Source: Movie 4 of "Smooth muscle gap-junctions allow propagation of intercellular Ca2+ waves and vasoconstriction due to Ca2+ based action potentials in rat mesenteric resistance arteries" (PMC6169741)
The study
The authors image calcium in smooth muscle of isolated rat mesenteric resistance arteries, and in other preparations also measure force, to test how far signals from local depolarization travel along the vessel.

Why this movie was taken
It examines a branched arcade (a second order feed branch and two third order branches, labelled in the frames) with intact endothelium. It is loaded with fluo-4, shown in grey, brighter when calcium rises. A 1 s pulse of 60 mM KCl is applied locally from a delivery tip at the distal end (T1) of a third order branch. Drugs are 1 µM BayK 8644 (activates L-type calcium channels) and 10 mM TEA (blocks potassium channels). Printed labels include "Normal Krebs" and later "TEA+BayK8644"; the supplement describes BayK 8644 alone, then both, so the exact first condition is unsure. Confocal imaging was at 33–70 frames per s, at 23 °C; playback speed and scale are not given.

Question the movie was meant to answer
Where and when does calcium change in the arcade after a brief local KCl pulse, and does this differ between solutions?

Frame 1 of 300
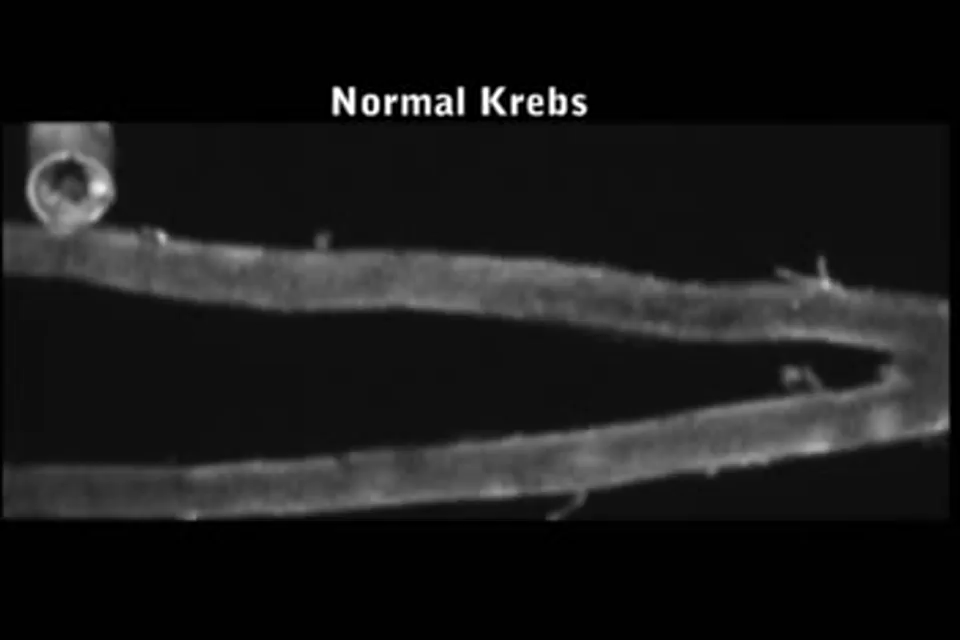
These mesenteric resistance arteries are at rest: fluo-4 is dim and fairly even along both third order branches and where they join the feed artery, as expected if most smooth muscle cells hold cytosolic calcium low. The few brighter patches could be individual active cells or uneven dye loading; one frame cannot tell them apart. Both branches look wide and smooth-edged, with no local constriction.

Smooth muscle cells wrap around each vessel and contract when calcium rises. In such arteries, depolarization opens L-type calcium channels, while potassium efflux pulls the membrane back toward rest and normally prevents regenerative spikes. Gap junctions link muscle cells to each other and, through the internal elastic lamina, to the endothelium, whose long, well-coupled cells can carry current along the vessel.

The delivery tip touches the far end of one branch, presumably T1. High potassium there will depolarize only the cells it reaches, so calcium rising farther away, in the junction or the sister branch, would point to a spreading electrical signal, provided the potassium itself does not drift there. The label reads "Normal Krebs", so potassium channels are probably unblocked and should keep the response local; TEA with BayK 8644 later shifts that balance toward excitation.

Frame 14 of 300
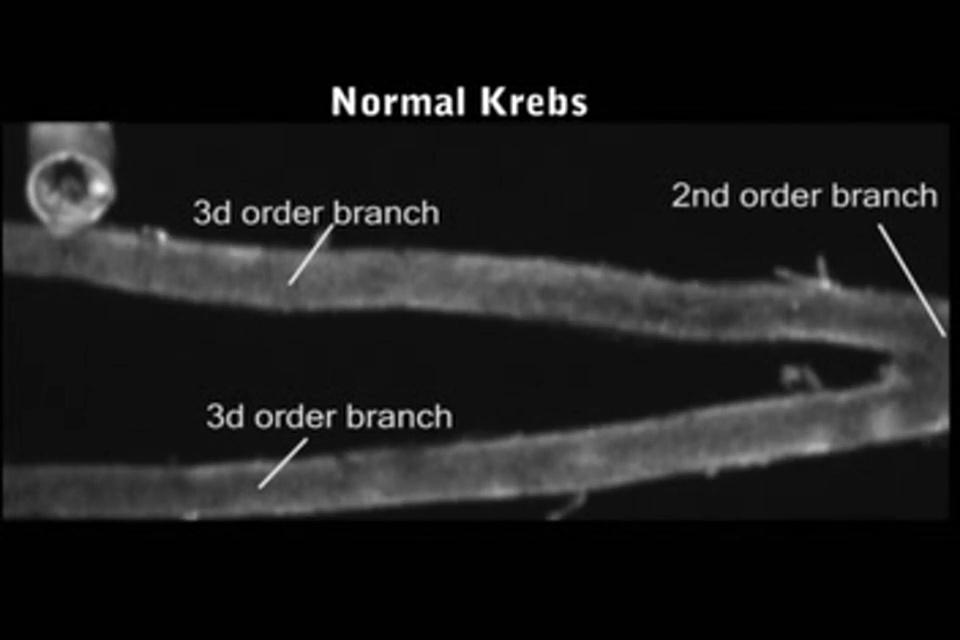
The arcade stays at rest. Smooth muscle calcium does not visibly rise in either third order branch or where they meet the second order vessel, and neither wall narrows, so there is no sign yet that potassium has reached the muscle beneath the tip.

The brighter patches, near the tip and along the sister branch close to the junction, keep their place and brightness throughout. That weakens the idea that they are cells firing brief calcium transients or waves, and favours uneven dye loading or cells with steadily higher calcium. The evidence is limited, because the interval may be short or a held image while the labels are shown.

The labels confirm the anatomy: a signal starting under the tip would have to travel the length of one third order branch, then cross the junction, to reach its sister.

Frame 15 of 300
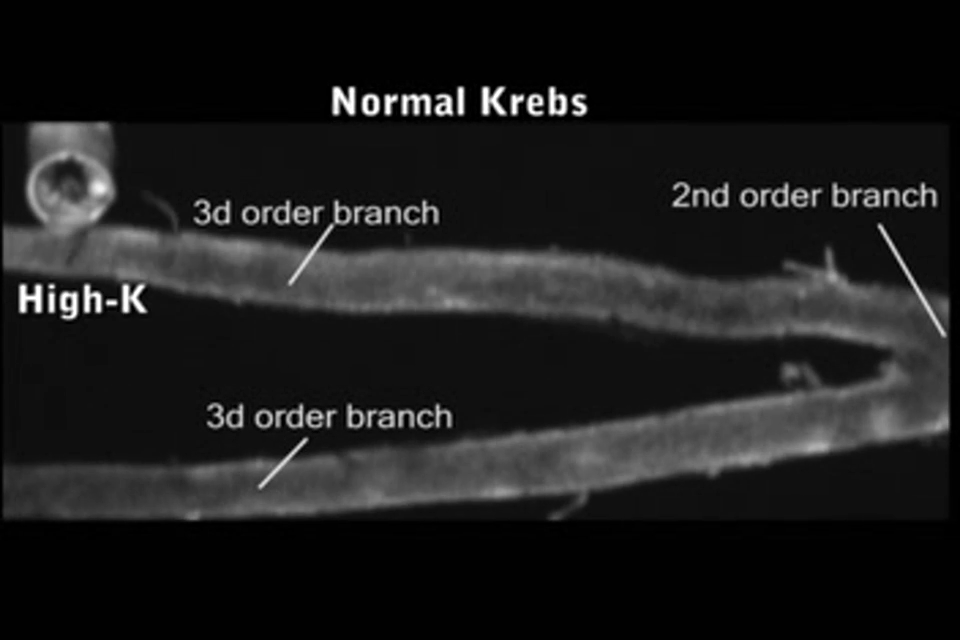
The muscle at the distal end of the treated branch is now labelled as receiving high potassium, but it shows no calcium response that can be trusted yet. The whole treated branch takes a new course within this single frame: its bright spots and a loose adventitial strand by the tip change along its full length, while the tip stays put. This is probably the start of another recording of the same vessels. A local jet would be expected to push mainly the wall beside it, although displacement cannot be fully excluded.

The slightly brighter wall beside and beneath the tip, and its apparently smaller diameter, therefore cannot be read as calcium entry or contraction, because there is no matching baseline before this frame. High potassium needs a little time to reach the wall, depolarize the cells and open their L-type channels, so a rise within the coming frames would be more telling.

The sister branch and the junction keep their earlier level.

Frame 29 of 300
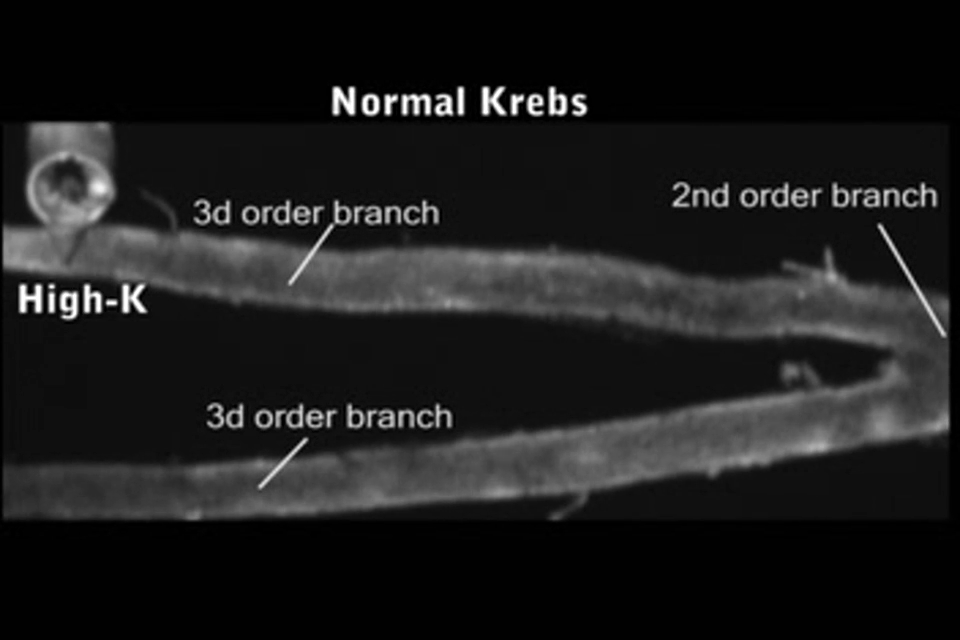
Smooth muscle cells under the tip, and in the end of the branch just beyond it, are now raising calcium. Their fluo-4 signal stays level for the first few frames of the label, then climbs steadily by about a third while the vessel stays still, so movement cannot easily explain it. A smooth rise shared across the wall, without separate flashes or a travelling front, fits many cells depolarized together by potassium, probably admitting calcium through L-type channels.

The response is local. It fades within a short distance on the junction side of the tip, and the rest of this branch, the junction and the sister branch stay at their earlier level. The potassium may be carried mainly toward the distal end: in the companion movie of a denuded artery, bath flow is marked as running toward the tip end. Open potassium channels probably also damp any current reaching neighbouring cells.

The wall has not clearly narrowed, as expected if contraction lags calcium.

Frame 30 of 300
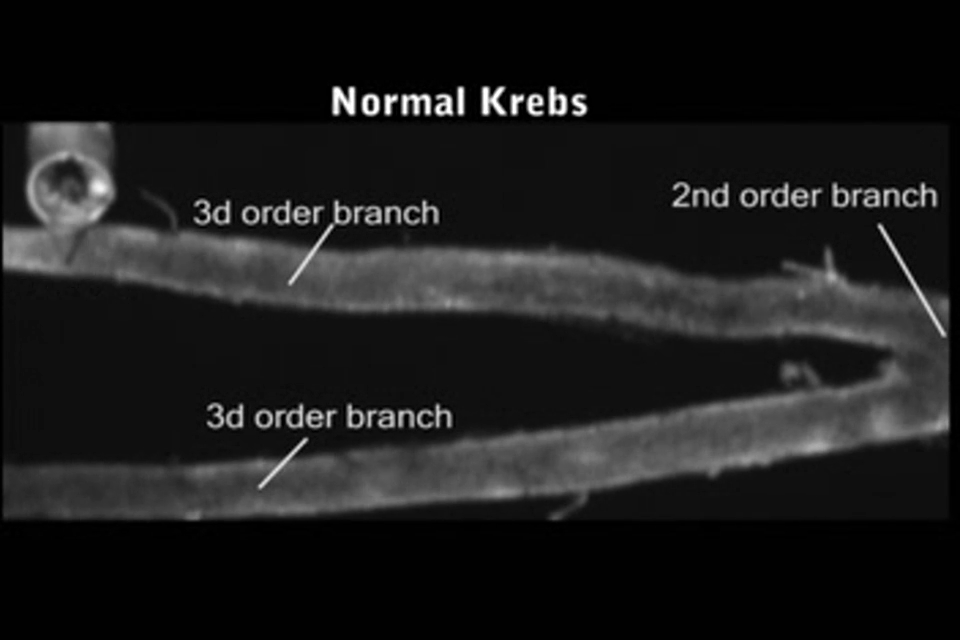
The High-K label has gone, so the pulse has probably just ended, yet the smooth muscle at the distal end of the treated branch still holds its raised calcium. Fluo-4 there is as bright as one frame earlier, and the wall has neither moved nor narrowed. One frame is too short to show recovery: potassium has to wash away from the wall before the cells repolarize and their L-type channels close, and pumps and exchangers must then clear the calcium.

If the label marks the 1 s pulse faithfully, its roughly 15 frames suggest that one frame is about 0.07 s, so the local rise built up over about a second.

The rest of this branch, the junction and the sister branch stay unchanged. Throughout the labelled pulse, then, calcium visibly rose only in muscle near the tip; a subthreshold depolarization could still have spread farther, because fluo-4 does not report voltage.

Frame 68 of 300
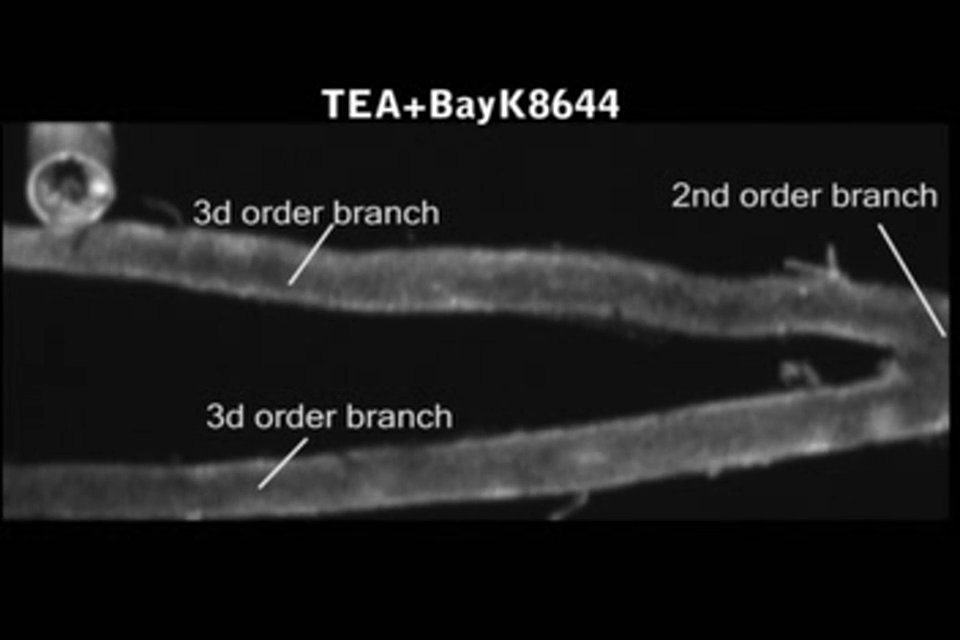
The smooth muscle at the distal end of the treated branch is now recovering. Its calcium keeps climbing slightly for a few frames after the High-K label goes, holds for about ten frames, then falls slowly and smoothly. By the end it has lost about two thirds of its rise, so clearance is slower than entry. Probably potassium washes away, the cells repolarize and L-type channels close, while pumps and exchangers remove the calcium; lingering potassium or dye kinetics could prolong the tail.

No delayed calcium rise appears in the rest of this branch, the junction or the sister branch, so the response began and ended locally. The responding end narrows by only a few percent, but the distal third of the branch slides gradually away from the sister by about a tenth of a vessel width. A weak local contraction pulling on the vessel could do this, though passive drift is possible.

The "TEA+BayK8644" label appears during this decline without a step in the signal, so it probably introduces the next recording early; this fading signal should not be read as a drug effect.

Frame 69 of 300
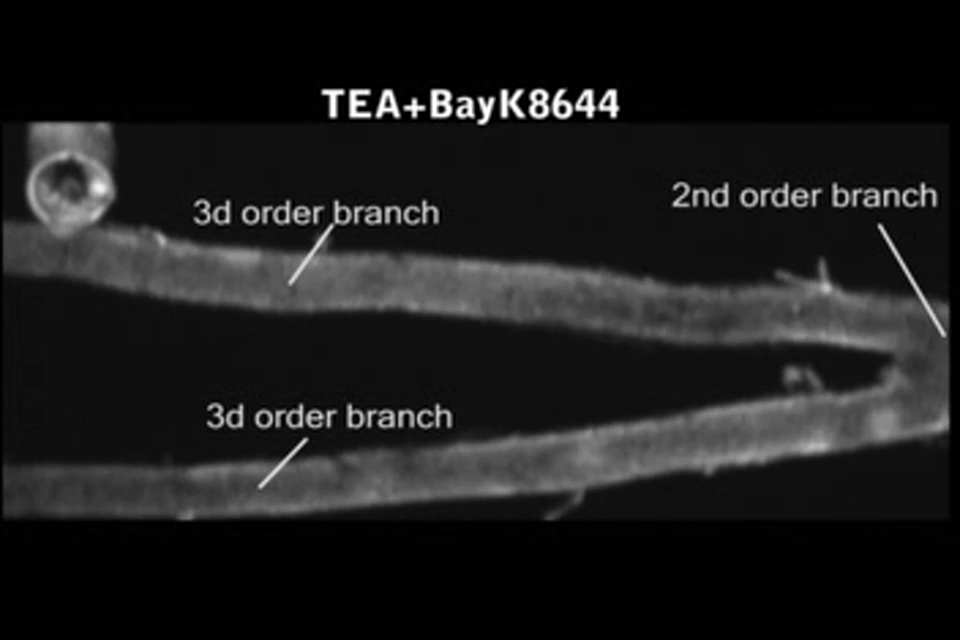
The arcade is now probably in TEA with BayK 8644, and its smooth muscle calcium is low. The treated branch changes course and its distal muscle loses the leftover calcium signal within one frame, too abruptly for relaxation or clearance, so this is another recording of the same vessels. That supports my reading that the label appeared early, over the end of the first response. The branch is also back on the course it had in the opening frames.

Fluo-4 is fairly even along both branches and the junction. Both branches are about a tenth narrower than in the previous recording, so some contraction may be present, from the drugs or left over from an earlier response. BayK 8644 favours L-type channel opening but still needs depolarization, so a sufficiently negative membrane would probably keep calcium entry low while TEA weakens the potassium brake. One frame cannot exclude intermittent firing.

Several bright patches in the sister branch persist across recordings, further favouring uneven loading or steadily brighter cells over brief transients.

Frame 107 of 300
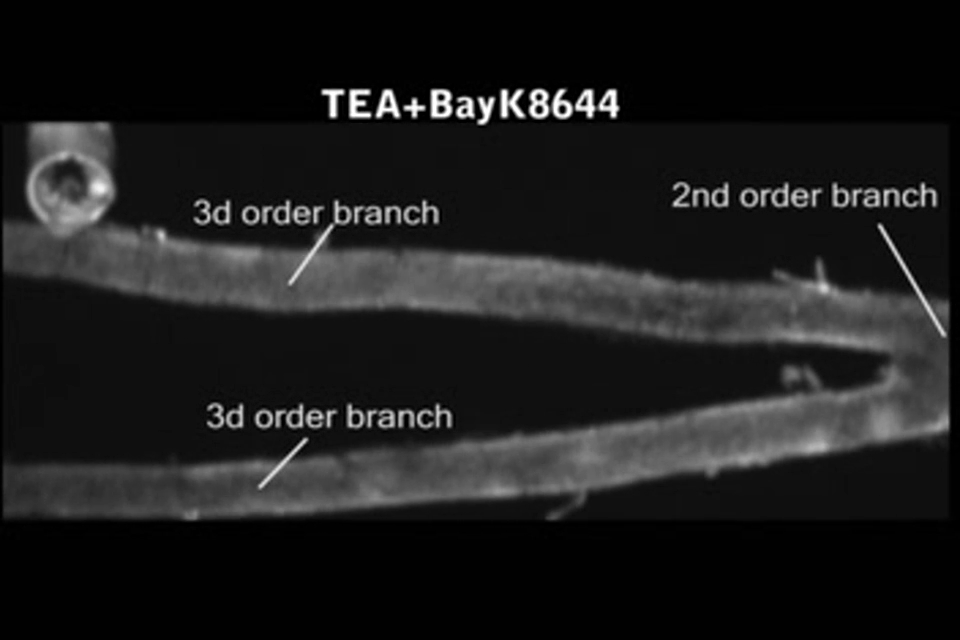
The arcade's smooth muscle stays electrically quiet in TEA with BayK 8644 while its walls slowly relax. Fluo-4 holds steady or drifts slightly down along both third order branches and the junction, with no flashes or travelling waves. Meanwhile both branches widen by a few percent and the treated branch straightens, its middle drifting away from the sister. The vessels were therefore probably still recovering from an earlier contraction, perhaps after a response that is not shown.

This run lasts a few seconds, so frequent spontaneous spikes are unlikely, though rarer ones could be missed. Blocking potassium channels and favouring L-type opening has not, by itself, triggered visible calcium entry here. Probably the resting membrane is still negative enough to keep most L-type channels closed, held there by potassium channels that TEA blocks poorly and perhaps by current shared with the coupled endothelium. The muscle may be primed but below threshold, which fluo-4 cannot show.

No High-K label has appeared, so this serves as the baseline for the next pulse.

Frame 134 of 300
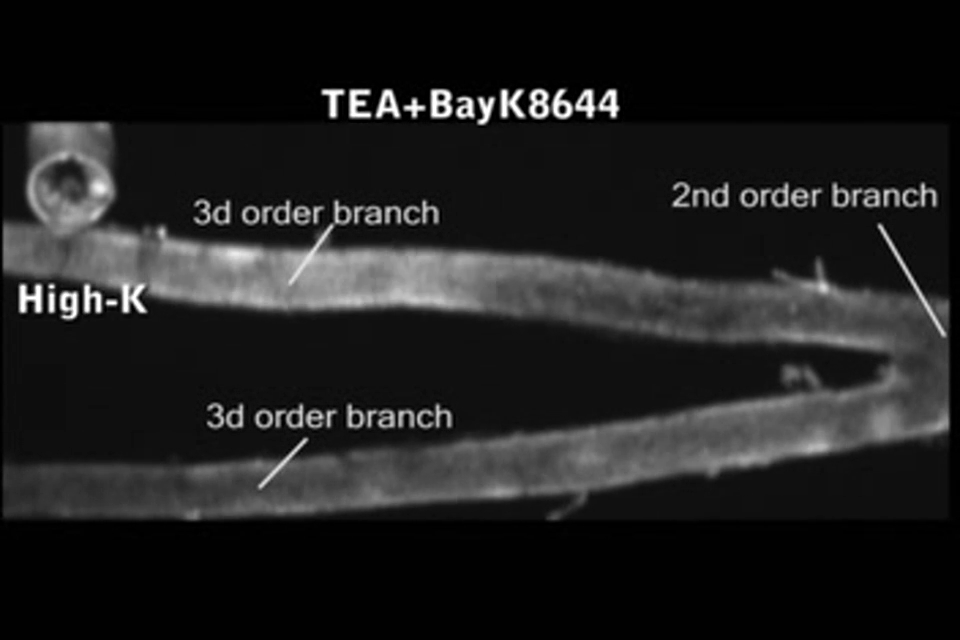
The smooth muscle in TEA with BayK 8644 now answers the potassium pulse with a calcium front that travels far beyond the tip. The branch is quiet when the High-K label appears; one frame later the muscle around the tip brightens abruptly, and over the next four frames the edge of raised calcium steps along the branch, now to about halfway to the junction. Before the pulse both branches finish widening, so the muscle starts relaxed. In the first recording the whole pulse produced only a gradual, local rise.

The rise is as strong far from the tip, roughly 50–70% above rest, as beside it and ends abruptly, unlike a passively fading signal. This suggests a regenerative calcium spike: L-type channels held open by BayK 8644, with TEA weakening the repolarizing brake, while gap junctions and perhaps endothelium pass current onward. Farther potassium flow remains possible at this stage.

A thin circumferential strip near the tip rises much less than its neighbours, perhaps poorly loaded or weakly responsive cells. The junction and sister branch remain unchanged.

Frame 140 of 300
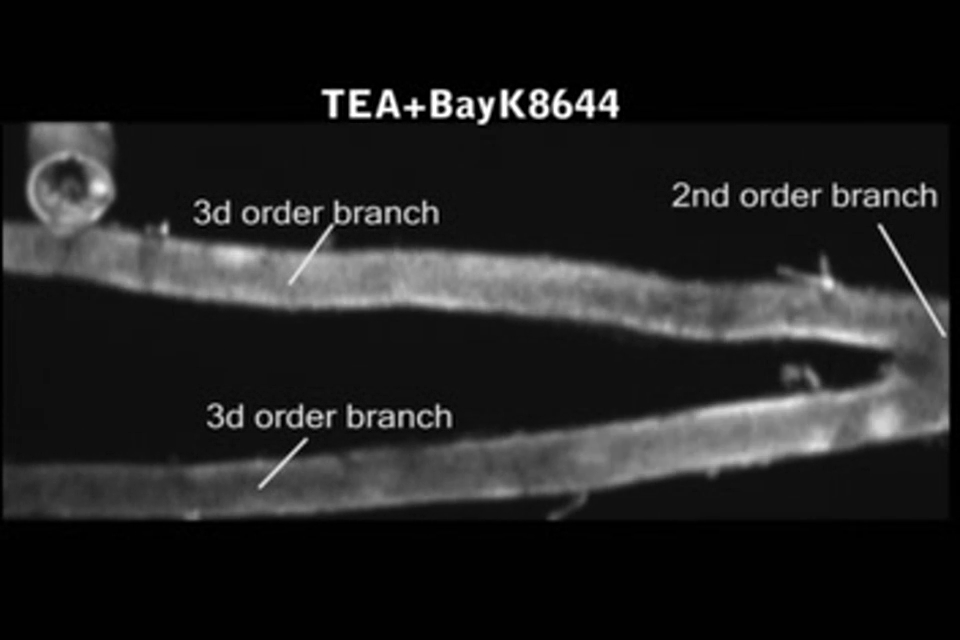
The smooth muscle is now conducting a regenerative calcium spike through the arcade, and it has entered the untreated sister branch. The front continues to the end of the treated branch within about two frames, and the visible part of the feed vessel brightens by about a fifth just after. The spike then pauses for two or three frames before the near half of the sister branch lights up strongly. Its far half is still quiet.

This order argues against drifting potassium, because the sister branch responds from the junction outward, about as the High-K label goes, without obvious fading in strength. Probably each depolarized stretch opens the L-type channels of the next through coupled cells, while TEA limits repolarization. The pause could reflect the larger feed artery drawing off current, so sister cells take longer to reach threshold. The label lasted ten frames, so if it marks the 1 s pulse, a frame here is nearer 0.1 s.

A dim band near the bend rises only about half as much as its neighbours but does not stop the spike. Calcium remains high behind the front, without clear constriction yet.

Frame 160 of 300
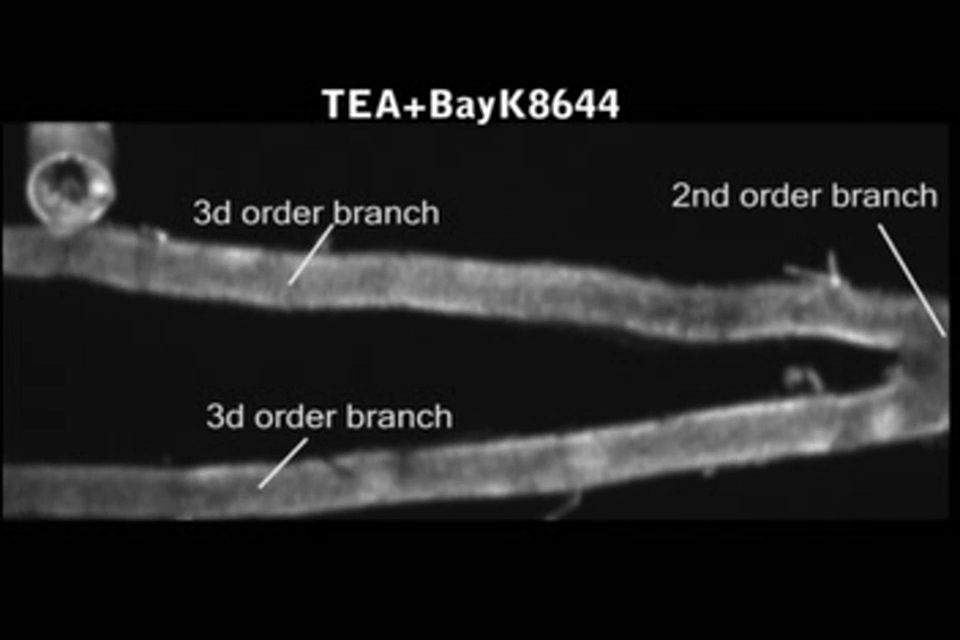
The regenerative calcium spike now sweeps the whole visible sister branch, and the muscle behind it contracts. The front passes mid-branch and reaches the far end by about the eighth frame, a little under a second. The far stretch looks dim throughout, yet its fluo-4 rises by about 40%, close to the rise elsewhere, so these cells are probably poorly loaded or out of focus and not silent. The signal does not weaken gradually, so each stretch probably renews it through its own L-type channels.

One narrow circumferential band becomes conspicuous because its neighbours on both sides brighten more. Current evidently passes it, perhaps through endothelium or underlying muscle, as at the bend in the treated branch.

Both branches narrow over the next one to two seconds, by about a tenth, and the treated branch bows slightly toward its sister. Narrowing continues after the front has passed and while calcium is already declining, as expected if force follows calcium through myosin phosphorylation. Calcium falls smoothly with no second front, probably as channels close and pumps clear it.

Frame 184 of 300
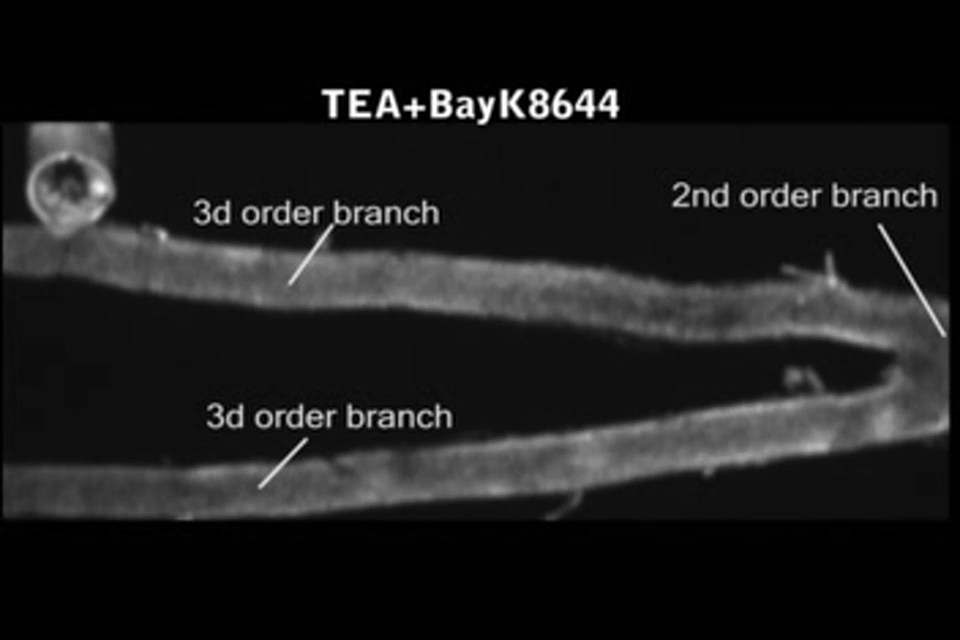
The smooth muscle in both branches is now clearing the calcium left by the conducted spike. Fluo-4 falls smoothly over this run of frames, about 2.4 s if a frame is near 0.1 s, and about three quarters or more of the rise is gone at its end, whereas the front crossed the sister branch in under a second. The fall shows no obvious travelling edge: the cells recover together, so each probably removes its own calcium by pumps and exchangers. The slow tail may reflect lingering BayK-modified L-type current, reduced potassium efflux under TEA, slower pumping at 23 °C, or dye kinetics.

The walls lag behind. Both branches stay close to their narrowest and only begin to widen as calcium nears rest, which fits slow myosin dephosphorylation and crossbridge detachment.

The dim circumferential bands near the tip and in the sister branch lose contrast as their neighbours fade, which supports cells that reported little rise. No second spike starts, so the primed muscle does not fire repetitively after this pulse.

